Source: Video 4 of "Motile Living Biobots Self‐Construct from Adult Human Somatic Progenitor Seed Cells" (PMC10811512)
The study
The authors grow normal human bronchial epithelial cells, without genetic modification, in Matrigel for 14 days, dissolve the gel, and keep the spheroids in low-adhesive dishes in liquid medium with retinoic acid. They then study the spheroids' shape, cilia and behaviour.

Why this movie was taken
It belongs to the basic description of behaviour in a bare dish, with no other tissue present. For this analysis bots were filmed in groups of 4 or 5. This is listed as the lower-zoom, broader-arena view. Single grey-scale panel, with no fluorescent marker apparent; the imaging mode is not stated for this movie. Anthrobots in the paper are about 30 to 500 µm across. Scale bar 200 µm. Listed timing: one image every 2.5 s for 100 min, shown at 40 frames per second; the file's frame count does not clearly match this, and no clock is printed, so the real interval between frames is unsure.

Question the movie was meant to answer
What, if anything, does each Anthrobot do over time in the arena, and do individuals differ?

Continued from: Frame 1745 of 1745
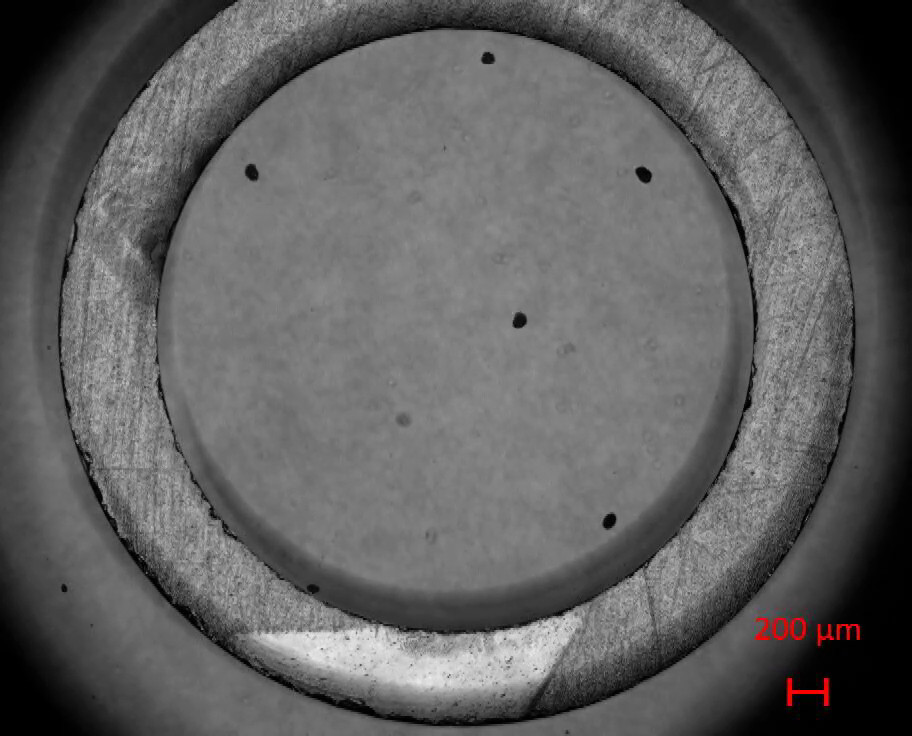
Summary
Anthrobots are balls of human airway epithelium with no muscle or nerve. Their cilia, unresolved here, presumably drive them, and lopsided thrust would turn travel into loops. At 2.5 s per frame, an uncertain interval, the movie lasts about 73 min. Six bots move while a faint body stays put, so bulk flow cannot explain their paths. One small bot follows the wall clockwise for about five-sixths of the movie, mostly at 9–18 µm/s. Two others loop in opposite senses by frames 353–401 (15–17 min), while two circle within about 100–150 µm. Two bots touch and travel together at frames 148–178 (6–7 min), then separate. The larger looper widens its turn, lodges on a rough stretch of wall at frames 568–904 (24–38 min), and is freed as the wall-follower touches it. The wall-follower leaves the edge after contacts, and circles clockwise in open liquid at about 37 µm/s during frames 1183–1378 (49–57 min). The near-wall bot goes from tight circling to slow pivoting after frame 454 (19 min). The lowest bot loops, pivots in place from frame 556, stands still at about 920–1282, loops slowly again until about 1381, and has stopped by frame 1630 (68 min).

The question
The movie clearly shows that individuals differ and what each does over time. Wall-following, looping in either sense and tight circling coexist at frames 353–401, and differences persist to frame 1745; size and shape carry identities through the contacts. Behaviour is not fixed, however. The larger looper changes from clockwise (frames 1–541) to counterclockwise (frames 1505–1745); the smaller former partner drops from about 20 to about 5 µm/s or less and reverses its turning; and the wall-follower can circle freely. Distinct movers are therefore supported better than permanent behavioural types. Walls and neighbours also shape paths, so not all differences are intrinsic. The uncertain interval affects speeds, very tight loops are sampled too sparsely to give their sense, and unseen cilia leave the cause of the differences untested.

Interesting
First, a bot's turn can change while its pace barely does, and can even reverse. The larger looper widens from about 400 µm to 1.1 mm at about 17 µm/s (frames 401–541), and later turns the other way at about 10 µm/s. Body tilt or a changed ciliary balance could explain this; I am confident of the change, not its cause. Tracking marked bots in three dimensions with live-labelled cilia would separate these causes.

Second, turning bias does not explain why the wall-follower stays at the edge. In open liquid it turns clockwise, which should steer it off a wall on its left, yet it hugs the ring clockwise at less than half its free speed. The freed bot, turning counterclockwise by then, also follows the wall clockwise. Near-wall flow or body shape probably holds them, and I am fairly confident of the mismatch. Filming single bots in open dishes, then in smooth-walled rings, would test this.

Third, contact switches behaviour. The wall-follower's main departures follow touches (frames 244, 484, 706, 901–907 and 1168–1174), one touch frees a lodged bot, and another at frames 1381–1384 precedes its return to the edge. A squeeze past a neighbour at frames 499–508 did not dislodge it, so contact is not sufficient. Comparing bots filmed alone and in pairs would show how much variety comes from encounters. The lowest bot's final stop could still mean adhesion, cancelling thrust or ciliary failure; its earlier restart makes permanent failure no more than one option, and tracer beads would show whether its cilia still beat.

